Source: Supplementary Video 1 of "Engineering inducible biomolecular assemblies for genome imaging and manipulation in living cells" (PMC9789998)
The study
The authors build SIMBA, a drug-inducible system that brings mCherry-tagged human HP1α (a heterochromatin protein) to chosen genomic sites in living cells, and test it for imaging those sites and altering nearby gene expression.

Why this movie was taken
It tests nSIMBA, the version guided by the transcription factor NFAT1. A HEK293T cell expresses NFAT1-GFP (green) and nSIMBA: NFAT1-8xSunTag, scFv-FKBP (binds SunTag) and FRB-mCherry-HP1α (red; carries nuclear localisation signals). ATP (30 µM) is given to trigger calcium signalling, which controls NFAT1 location and DNA binding; rapamycin (100 nM) is then added to make FKBP and FRB bind, linking HP1α to NFAT1-SunTag. Live wide-field fluorescence, single merged panel. The printed clock runs from 00:00:00 to 00:30:00 (read as 30 min); printed labels give the drugs present. Scale bar 2 µm. Many frames in the file are repeats (about 66 distinct).

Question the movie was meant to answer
Where are the green and red signals before and after each drug, and how do any labelled structures behave over time, relative to each other and to their neighbours?

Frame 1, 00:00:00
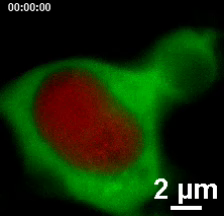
This HEK293T cell is at rest, with its calcium-controlled transcription factor held outside the nucleus: NFAT1-GFP fills the cytoplasm and is largely excluded from the nucleus, while FRB-mCherry-HP1α is confined there by its localisation signals. From other work, resting NFAT1 is heavily phosphorylated, which masks its import signal. ATP acting on purinergic receptors raises cytosolic calcium, calcineurin strips the phosphates, and NFAT1 enters the nucleus and binds DNA.

No drug label is printed yet, so the two halves of nSIMBA should be both unlinked and in separate compartments. NFAT1-8xSunTag carries the scFv-FKBP and is itself unlabelled; it presumably sits in the cytoplasm like NFAT1-GFP, but that is an inference. HP1α is spread through the nucleoplasm with no discrete foci, apart from a weaker patch toward one end that may be a nucleolus. This suggests a mostly mobile pool, although wide-field blur could hide small heterochromatin clusters. An adjoining cell, or a lobe of this one, also has NFAT1-GFP around a dimmer centre but no evident HP1α.

The experiment asks two things in sequence: whether ATP moves NFAT1 into the nucleus, and whether rapamycin, by bridging FKBP to FRB, then gathers HP1α onto NFAT1-SunTag, up to eight scFv-FKBP sites per molecule.

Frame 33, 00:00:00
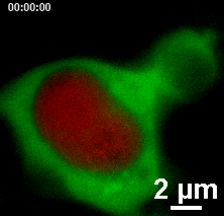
The cell is still at rest: NFAT1-GFP stays cytoplasmic and FRB-mCherry-HP1α stays nuclear, with no detectable exchange between the compartments. The clock has not advanced and no drug label has appeared, so these images may be near-repeats of one time point. They confirm the starting state but say little about how stable it is.

One refinement to the earlier note: HP1α is not perfectly even, because a very faint speck sits beside the weaker, possibly nucleolar patch, at the same position throughout. It could be a small patch of perinucleolar heterochromatin, where HP1α binds methylated histone H3 in other cells, but it is barely above its surroundings and could be noise carried through repeated images. No matching NFAT1-GFP spot is seen there, so nothing suggests an nSIMBA assembly. Any foci that form after rapamycin should be judged against this slightly uneven HP1α baseline.

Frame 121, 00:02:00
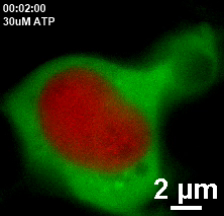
The cell now has ATP in its medium, but its NFAT1 has not visibly moved: at 2 min NFAT1-GFP still fills the cytoplasm and is largely excluded from the nucleus, at roughly a tenth of the cytoplasmic level. That does not mean ATP has failed. In other cells calcium rises within seconds, whereas NFAT dephosphorylation and import take minutes, so calcineurin may already be at work. No calcium reporter is present to show this.

FRB-mCherry-HP1α looks about a third brighter throughout the nucleus, without gathering into foci, while cytoplasmic NFAT1-GFP hardly changes. Two minutes is too short for much new mCherry to be made and mature, and a change in one signal alone points to exposure or display of the mCherry channel rather than focus or HP1α recruitment. Without rapamycin, HP1α should remain unlinked to NFAT1-SunTag.

The nucleus has shifted slightly, yet the faint HP1α speck still appears beside the weaker, possibly nucleolar patch. This makes a real chromatin feature more likely than the image noise suggested earlier.

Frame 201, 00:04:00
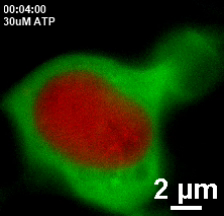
Four minutes into the movie, with ATP present, NFAT1 still has not visibly entered the nucleus: NFAT1-GFP remains bright in the cytoplasm, and the nuclear interior shows no clear gain. Where the two signals mix along the nuclear edge, the cause is probably cytoplasm above or below the sloping nucleus, since the same overlap was there at 2 min. Either the calcium signal has not yet kept enough NFAT1 dephosphorylated, or import is still too small to see against this out-of-focus cytoplasmic light.

FRB-mCherry-HP1α is slightly more mottled at one end of the nucleus, with brighter grains around two weaker patches that may be nucleoli. The earlier speck now looks like part of this texture, which fits HP1α on perinucleolar heterochromatin. Without rapamycin, it should not be nSIMBA assembly, and no NFAT1-GFP spots match it. The nucleus has shifted and changed outline slightly while the adjoining cell or lobe has blurred, so a tilt or focus change could have revealed the grains.

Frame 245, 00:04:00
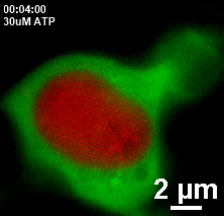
The cell shows no new response to ATP here: NFAT1-GFP is still cytoplasmic and FRB-mCherry-HP1α still nuclear. The clock also still reads 4 min, and even the fine grain of both signals repeats, so this is almost certainly the same exposure shown again. It therefore says nothing about whether NFAT1 import has stalled, and the unchanged HP1α grains beside the possible nucleoli are not independent evidence that those grains are stable.

One baseline feature matters for later: the cytoplasm beside the nucleus holds a small, slightly brighter NFAT1-GFP patch and, near it, a rounded area with less NFAT1. The dim area is probably a vacuole or other organelle that excludes the protein, and the bright patch could be a local accumulation or simply thicker cytoplasm. Neither has matching HP1α, and rapamycin is still absent, so neither should be counted as nSIMBA assembly.

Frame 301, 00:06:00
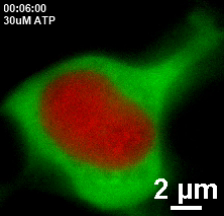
The cell is changing shape while NFAT1 stays mostly cytoplasmic, 6 min into the movie. NFAT1-GFP overlaps HP1α in a slightly broader band around the nuclear margin, but the centre of the nucleus shows little gain, while the cytoplasm around the nucleus brightens by nearly a fifth. Imported NFAT1 should spread through the nucleoplasm rather than stay at its edge, so a thicker layer of cytoplasm over a sloping nuclear surface is the simpler explanation, though a small early influx can't be excluded.

The nucleus has become more indented beside the thick cytoplasm at the base of the side lobe, and that lobe now looks like a narrow, tapering process continuous with this cell. This favours a protrusion over the separate cell I allowed earlier, and its former dim centre need not have been a nucleus. Cytoskeletal forces probably drive the reshaping and the thickening of the cell body; nothing here ties them to ATP.

The HP1α grains persist at the same end of the nucleus in a new exposure, supporting real chromatin texture, still without NFAT1-GFP foci.

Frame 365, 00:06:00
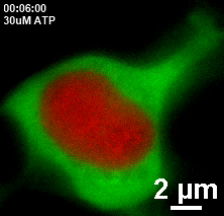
The cell shows no further response to ATP here: NFAT1-GFP remains mostly cytoplasmic and FRB-mCherry-HP1α remains nuclear. The clock still reads 6 min and the fine grain of both signals matches, so this is almost certainly the same exposure repeated. It can't show whether NFAT1 import has begun, or whether the nuclear indentation and side process are still changing.

The cytoplasm just outside the HP1α-grained end of the nucleus holds a few faintly brighter NFAT1-GFP patches, near where a brighter patch was seen at 4 min. That makes a persistent cytoplasmic feature plausible, perhaps a local accumulation or protein squeezed between organelles, though two time points are too few to be sure. The patches lie outside the nucleus and lack matching HP1α, so they are not evidence of NFAT1 gathering on DNA or of nSIMBA assembly.

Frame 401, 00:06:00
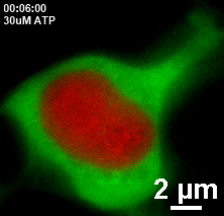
The cell shows no further response to ATP: NFAT1-GFP is still mostly cytoplasmic and FRB-mCherry-HP1α still nuclear. The clock remains at 6 min and the fine grain matches throughout, so this is almost certainly the same exposure again and adds no information on the rate of NFAT1 import.

The nuclear margin does bear on the earlier reading of the overlap. NFAT1-GFP mixes with HP1α most noticeably beside the indentation, where the neighbouring cytoplasm is thick, and HP1α fades outward across the same zone. That fits cytoplasm lying over or under a thinning nuclear edge better than NFAT1 spread through the nucleoplasm, although a small influx could still be hidden. The test will be whether NFAT1-GFP rises in the nuclear centre at a later clock time.

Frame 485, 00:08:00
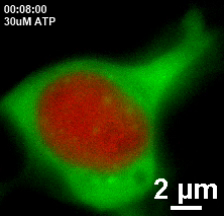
NFAT1 now appears to be entering the nucleus and gathering at discrete sites, 8 min into the movie. Several faint NFAT1-GFP foci, absent at 6 min, lie inside the HP1α-filled nucleus, some near its margin and at least one well inside. NFAT1-GFP also about doubles in the nucleoplasm at the nuclear centre while the cytoplasm beside the nucleus dims slightly, which is what transfer between the two compartments would produce. This fits calcineurin-driven import followed by DNA binding, probably at clustered NFAT sites, though the movie doesn't identify the sequences. The nucleus still holds only about a fifth of the cytoplasmic concentration, so the response is partial.

FRB-mCherry-HP1α shows no enrichment at these foci, as expected without rapamycin.

The nucleus has rounded out and lost its indentation, with almost no change in projected area, while the dim cytoplasmic organelle and bright NFAT1 patch are sharper. A focus shift could therefore have helped reveal the foci, but added cytoplasmic haze is a poor explanation for the nucleoplasmic gain when the cytoplasm itself is dimmer.

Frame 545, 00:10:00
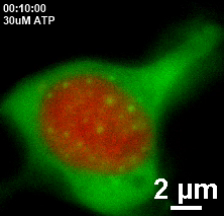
NFAT1 is now clearly building up in the nucleus and concentrating at many sites. Between 8 and 10 min, the few faint NFAT1-GFP foci grow into well over a dozen, the nucleoplasm between them gains NFAT1 as well, and the cytoplasm dims slightly. Together these fit continued calcineurin-driven import, although bleaching or focus could add to the dimming and most NFAT1 is still cytoplasmic.

The brightest foci lie close to where faint ones stood at 8 min. That persistence largely settles the earlier focus concern and suggests fixed chromatin sites that load with NFAT1 as its nuclear concentration rises. Clustered NFAT motifs, perhaps in repetitive DNA, could hold enough molecules to be visible; NFAT1 self-association into condensates is an alternative this movie can't exclude.

FRB-mCherry-HP1α remains broadly spread, with no obvious gathering at the foci, as expected without rapamycin. The NFAT1 sites are therefore in place before the bridge is made. The side process has also lost its forked tip, probably through ordinary cytoskeletal remodelling.

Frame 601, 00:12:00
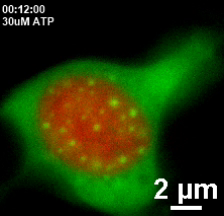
NFAT1 is still loading onto its nuclear sites. Between 10 and 12 min, NFAT1-GFP contrast at the foci rises by about half, while their number, roughly thirty, hardly changes, so existing sites are filling rather than many new ones appearing. The nucleoplasm also gains nearly a third more NFAT1, which fits continuing import feeding the sites, although much NFAT1 remains cytoplasmic. The unequal brightening could reflect different numbers of NFAT1-binding motifs, or sites lying at different depths of focus.

The foci largely keep their arrangement while turning together, clockwise by about 7°: those on opposite sides of the nucleus shift in opposite directions, while the one near the centre barely moves. This looks like nuclear rotation, probably driven by cytoskeletal forces, and suggests that NFAT1 is held on chromatin or another nuclear scaffold. It argues against freely drifting droplets, though not chromatin-anchored condensates.

FRB-mCherry-HP1α remains broadly distributed, with no enrichment at the NFAT1 foci. Without rapamycin, growth of an NFAT1 site has therefore not visibly recruited HP1α.

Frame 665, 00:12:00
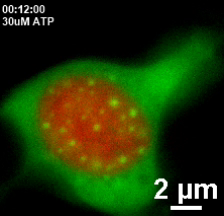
The cell shows no further NFAT1 response here: the clock still reads 12 min and the fine grain of both signals matches, so this is almost certainly the same exposure repeated. It can't show whether NFAT1 import is still running or whether the nucleus is still turning.

The arrangement of the sites does add something. NFAT1-GFP foci are spread through much of the nucleus but are nearly absent from a zone running from just beside the central focus toward one end, and the nucleoplasm there holds about a third less NFAT1. HP1α is not reduced in that zone; it is as strong as elsewhere or slightly stronger. The smaller patch of weak HP1α near the nuclear end is a different place, and is not especially poor in NFAT1. Compact chromatin that keeps NFAT1 out, or a nucleolus that the NLS-bearing HP1α construct enters, could explain the NFAT1-poor zone; no marker distinguishes them. Some foci are compact and bright while others are broad and dim; the dim ones probably lie out of focus, so brightness is a poor guide to how much NFAT1 each site holds.

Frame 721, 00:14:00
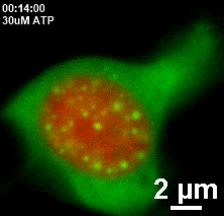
NFAT1 continues to move into the nucleus, but between 12 and 14 min its sites are changing unevenly rather than all growing. NFAT1-GFP rises slightly between the foci while the cytoplasm dims a little, which fits slower continued import, although bleaching could explain part of the cytoplasmic loss.

The site near the nuclear centre and some near the nuclear edge become brighter and sharper, while a large one near the side process and another at the opposite flank become broader and dimmer. Brightening with sharpening, and dimming with spreading, points mainly to sites tilting into and out of focus, rather than NFAT1 trading places between them, though some real loading may be mixed in.

The array keeps its layout with a small shift and only a few degrees of further clockwise turn, so the sites still behave as chromatin-anchored. FRB-mCherry-HP1α shows no clear gathering at them, providing another pre-rapamycin baseline.

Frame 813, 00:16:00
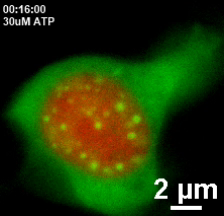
The NFAT1 response has reached its plateau by 16 min, while the nucleus keeps turning. Between 14 and 16 min, NFAT1-GFP between the foci no longer rises, staying at about two thirds of the level in the cytoplasm beside the nucleus, and most bright sites persist. Import and export may be in balance, though two minutes can't establish that.

The array turns clockwise by another 6°, with the central site almost fixed, so the sites still move as if tethered to one scaffold. Two sites near the flank opposite the side process give way to one brighter focus. It lies closer to where rotation would carry one of the pair than midway between them, so loss of the other from focus seems likelier than fusion.

NFAT1 is also depleted from two patches where HP1α remains strong, and these turn with the array. They could be compact chromatin or nucleoli that the NLS-bearing HP1α construct enters. HP1α still shows no clear enrichment at NFAT1 sites before rapamycin.

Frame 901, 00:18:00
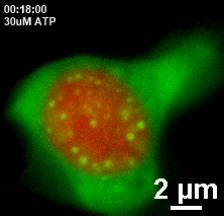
NFAT1's response stays level, with a first hint of decline, at 18 min, while the nucleus turns faster. NFAT1-GFP between the foci is a few per cent lower than at 16 min and much NFAT1 remains cytoplasmic, which fits import balanced or just outpaced by rephosphorylation and export. Bleaching is an unlikely cause, because the cell's total NFAT1-GFP has not dropped.

The array turns clockwise by about 14°, roughly double the previous interval. Sites on opposite flanks move in opposite directions yet keep nearly the same spacing, and the NFAT1-poor, HP1α-containing patches turn with them. The nuclear outline tilts the same way by about 8°, so envelope and contents turn together, though the outline lags. This supports chromatin tethering and whole-nucleus rotation, probably driven by cytoskeletal forces, with the surrounding cell partly holding the nuclear shape in place.

The large site near the side process becomes dimmer and elongated while its neighbour stays compact. Defocus or partly resolved adjacent sites seem likelier than NFAT1 release or splitting. HP1α still shows no enrichment at NFAT1 foci; rapamycin is not yet present.

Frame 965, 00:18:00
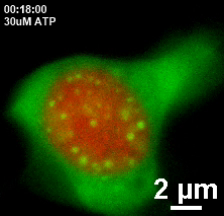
The cell shows no new response here: the clock still reads 18 min and the fine grain of both signals repeats, so this is almost certainly the same exposure. It adds nothing on whether NFAT1 has truly levelled off or whether the nucleus is still turning.

The image is still a useful baseline before rapamycin. Many of the stronger NFAT1-GFP sites lie toward the nuclear margin, with one near the centre, so NFAT1 probably binds chromatin in several nuclear regions, although wide-field blur hides their depth. NFAT1-GFP stands well above its surroundings at these sites, whereas FRB-mCherry-HP1α taken alone is within about 1% of its surroundings there, no more than at random nuclear positions, so HP1α is neither gathered nor excluded on average. A faint NFAT1-GFP speck also sits at or just beyond the nuclear edge, in thick cytoplasm. Without clear HP1α around it, it can't be assigned to chromatin and shouldn't be counted as a nuclear site.

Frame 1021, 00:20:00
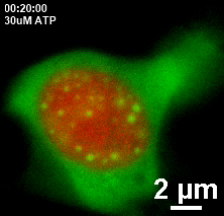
The nucleus is beginning to lose NFAT1 at 20 min: NFAT1-GFP in the nucleoplasm is more than a tenth below its 14 min peak, while the cytoplasm beside the nucleus has brightened slightly and most sites persist. Opposite changes in the two compartments fit export now outpacing import, perhaps because the ATP-driven calcium signal is fading, rather than bleaching; a focus change could contribute. The loss starts before any rapamycin label.

The nucleus has reversed its turn, rotating counterclockwise by about 14°. The row of sites nearest the thick cytoplasm shifts toward the flank facing the side process, while the bright pair on that flank moves toward the base of the process.

That pair also comes closer together, from about 1.05 to 0.8 µm, while spacing within the row barely changes. Some out-of-plane rolling or local chromatin deformation probably accompanies the turn. Several sites at the opposite end blur, and the elongated one becomes compact, arguing against true splitting.

HP1α remains without enrichment at NFAT1 sites, with rapamycin still absent.

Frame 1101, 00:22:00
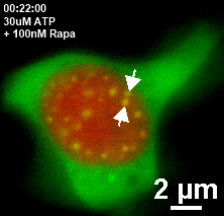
Rapamycin now appears to be linking HP1α to the NFAT1 sites. The drug label is new at 22 min, and foci across the nucleus, where HP1α had matched its surroundings, now hold about 12% more FRB-mCherry-HP1α than the nucleoplasm around them. This fits FKBP-FRB bridging onto NFAT1-8xSunTag already bound at these sites, with no new scaffold needed. NFAT1-GFP is dimmer at several foci, but the HP1α signal itself rises, so the shift is not just NFAT1 loss.

NFAT1 keeps draining from the nucleoplasm, which falls by about an eighth as the perinuclear cytoplasm brightens. That fits net export; it began before rapamycin, so the bridge need not cause it.

The sites turn counterclockwise by another 20°, so HP1α seems to join existing chromatin-tethered sites. The arrowed pair near the side process closes by about a third, to roughly 0.5 µm. The approach began before rapamycin, so it need not be caused by HP1α; tilt or local chromatin motion could explain it. They remain separate.

A bright NFAT1-GFP speck in the thick cytoplasm lacks HP1α, consistent with HP1α's nuclear confinement.

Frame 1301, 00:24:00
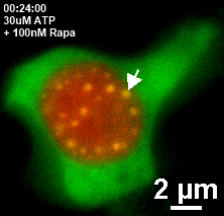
Rapamycin-driven recruitment is strengthening: by 24 min, FRB-mCherry-HP1α at the NFAT1 sites stands over 20% above the surrounding nucleoplasm, roughly twice the excess at 22 min. The sites stay bright in NFAT1-GFP too, so the larger HP1α share is not just NFAT1 loss. FKBP-FRB pairs are probably still forming on the multivalent SunTag scaffold. Loading is uneven between sites. The flank beside the side process looks richer in NFAT1 mainly because cytoplasmic haze lies over it; some interior sites hold at least as much NFAT1 per HP1α. Most HP1α is still in the nucleoplasm.

The arrowed pair now appears as one focus, lying between the positions the two would reach by moving with their neighbours. That position favours coalescence, but the focus is no larger than its neighbour and holds only about 60% of the pair's earlier NFAT1-GFP, close to one site's worth, while neighbouring sites kept theirs. One partner leaving focus is therefore as likely. HP1α self-association or cross-bridging could promote fusion, yet the pair was converging before rapamycin.

Other sites largely keep their layout as the nucleus shifts, turning only about 3°, so the change is local.

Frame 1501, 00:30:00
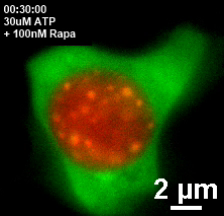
NSIMBA sites gain more HP1α while the nucleus goes on losing NFAT1. By 28 min FRB-mCherry-HP1α at the foci stands about 30% above its surroundings, and it holds there at 30 min, so loading is levelling off. NFAT1-GFP meanwhile falls by about a quarter between foci and by about a third at the foci that remain distinct, as perinuclear cytoplasm brightens slightly. Nuclear HP1α stays steady, so net NFAT1 export fits better than bleaching or a thinner nucleus.

At 26 min the focus formed earlier lies about 1 µm from its neighbour near the side process. By 28 min one visibly larger focus stands between the positions expected from nuclear rotation, holding about 1.5 times one partner's HP1α. That supports coalescence, which multivalent SunTag scaffolds and HP1α self-association could favour. At 30 min it persists but is dimmer, with a smaller site beside it, probably the next in the row and hidden by the arrow at 28 min; incomplete fusion or re-separation can't be excluded.

The nucleus turns clockwise by about 13°, then counterclockwise by nearly 30°. Fewer foci are distinct by 30 min, but several blur, so coalescence can't explain all the loss. The cell retracts the lobe opposite its side process by about 1.5 µm.

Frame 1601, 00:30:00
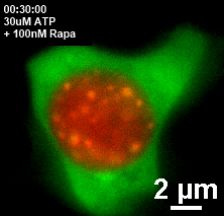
The cell shows no further change: the clock still reads 30 min and the fine grain of both signals matches, so this is almost certainly the last exposure repeated. It can't show whether the apparently coalesced site would stay merged, or whether HP1α loading has finished.

The end state does refine the point about uneven loading. Sites on the flank facing the side process, including the merged one and its small neighbour, look richer in NFAT1-GFP, but the nucleoplasm around them is also brighter in NFAT1-GFP, as expected from out-of-focus cytoplasm. Judged against their own surroundings, they hold no more NFAT1 per HP1α than several sites deeper in the nucleus or on the far side, so the flank-to-flank difference gives no evidence for regional differences in FKBP-FRB bridging. Some site-to-site variation remains.

Much HP1α remains in the nucleoplasm and most NFAT1 is back in the cytoplasm. A bright NFAT1 patch just outside the nucleus lacks matching HP1α, so visible co-assembly remains nuclear.

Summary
NSIMBA couples a calcium-controlled transcription factor to a drug-controlled bridge. From other work, ATP raises calcium and calcineurin dephosphorylates NFAT1, exposing its import signal; rapamycin then joins scFv-FKBP on NFAT1-SunTag to FRB-mCherry-HP1α.

At rest, NFAT1-GFP was cytoplasmic and HP1α nuclear, without distinct assemblies. ATP was present by 2 min, but little NFAT1 entry was detectable through 6 min. Faint nuclear NFAT1 foci appeared at 8 min and multiplied and brightened by 12 min. The nucleoplasm peaked at 14–16 min, at about two thirds of the perinuclear cytoplasmic level, then fell from about 18–20 min onward to about a third by 30 min. The foci turned together, as expected if chromatin or another nuclear scaffold holds them.

Rapamycin was present by 22 min. HP1α at these existing sites went from no excess over its surroundings at 20 min to about 12% at 22 min and 30% at 28 min, then held. Neighbouring sites appeared to merge by 24 min and again by 28 min. Much HP1α stayed in the nucleoplasm, so recruitment was partial. No calcium, DNA sequence or gene expression was measured.

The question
The movie answers clearly where the proteins go, and partly how the sites behave. NFAT1-GFP is cytoplasmic before ATP (0 min) and partly nuclear afterwards, in foci lacking HP1α enrichment (8–20 min). After rapamycin, HP1α joins those foci (22–30 min) while cytoplasmic NFAT1 patches lack it, and NFAT1 itself drains back toward the cytoplasm.

Most sites keep their layout as the nucleus turns. One pair stays about 1.1 µm apart to 18 min, closes to 0.8 µm at 20 min and 0.5 µm at 22 min, and appears as one focus at 24 min. That focus holds only about 60% of the pair's NFAT1, so one partner leaving focus is as likely as fusion. It apparently joins another neighbour by 28 min, giving a larger focus with about 1.5 times one partner's HP1α, better evidence for coalescence, though wide-field overlap remains possible. Convergence began before rapamycin, and without a no-rapamycin control the bridge can't be credited with causing fusion.

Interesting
1. The nucleus turns reversibly. Sites on opposite flanks move oppositely: clockwise by roughly 30° from 10 to 18 min, then mainly counterclockwise, with another clockwise swing at 24–26 min. Cytoskeletal motors acting through the nuclear envelope probably drive this. I'm confident of rotation, not its cause. Test by labelling lamina and chromatin in 3D, with dynein or actomyosin inhibitors.

2. The nucleus loses its indentation between 6 and 8 min, as NFAT1 foci appear, and is nearly round by 30 min. Its projected area barely changes at 6–8 min, so ordinary reshaping, tilt or a calcium-dependent relaxation fits better than swelling. I'm fairly sure of the outline change, unsure of any ATP link. Test with nuclear volume measurements, a calcium reporter, chelation and vehicle controls.

3. NFAT1 between foci falls by about 40% from 14 to 30 min as perinuclear NFAT1 rises by about a fifth, while nuclear HP1α stays steady. I'm fairly confident this is net export, starting before rapamycin; a fading calcium signal is the likely but unmeasured cause. In HEK293 cells whose calcium signal was cut off, NFAT1 left at only about 0.014 per minute [PMC5128683]; the fall here, roughly 0.03–0.05 per minute, is faster, so focus or cell shape may exaggerate it. NFAT1 at the foci falls too, so the movie gives no sign that the bridge holds NFAT1 in place. Test with a calcium reporter, an export inhibitor, rapamycin-free controls and photobleaching recovery at sites.

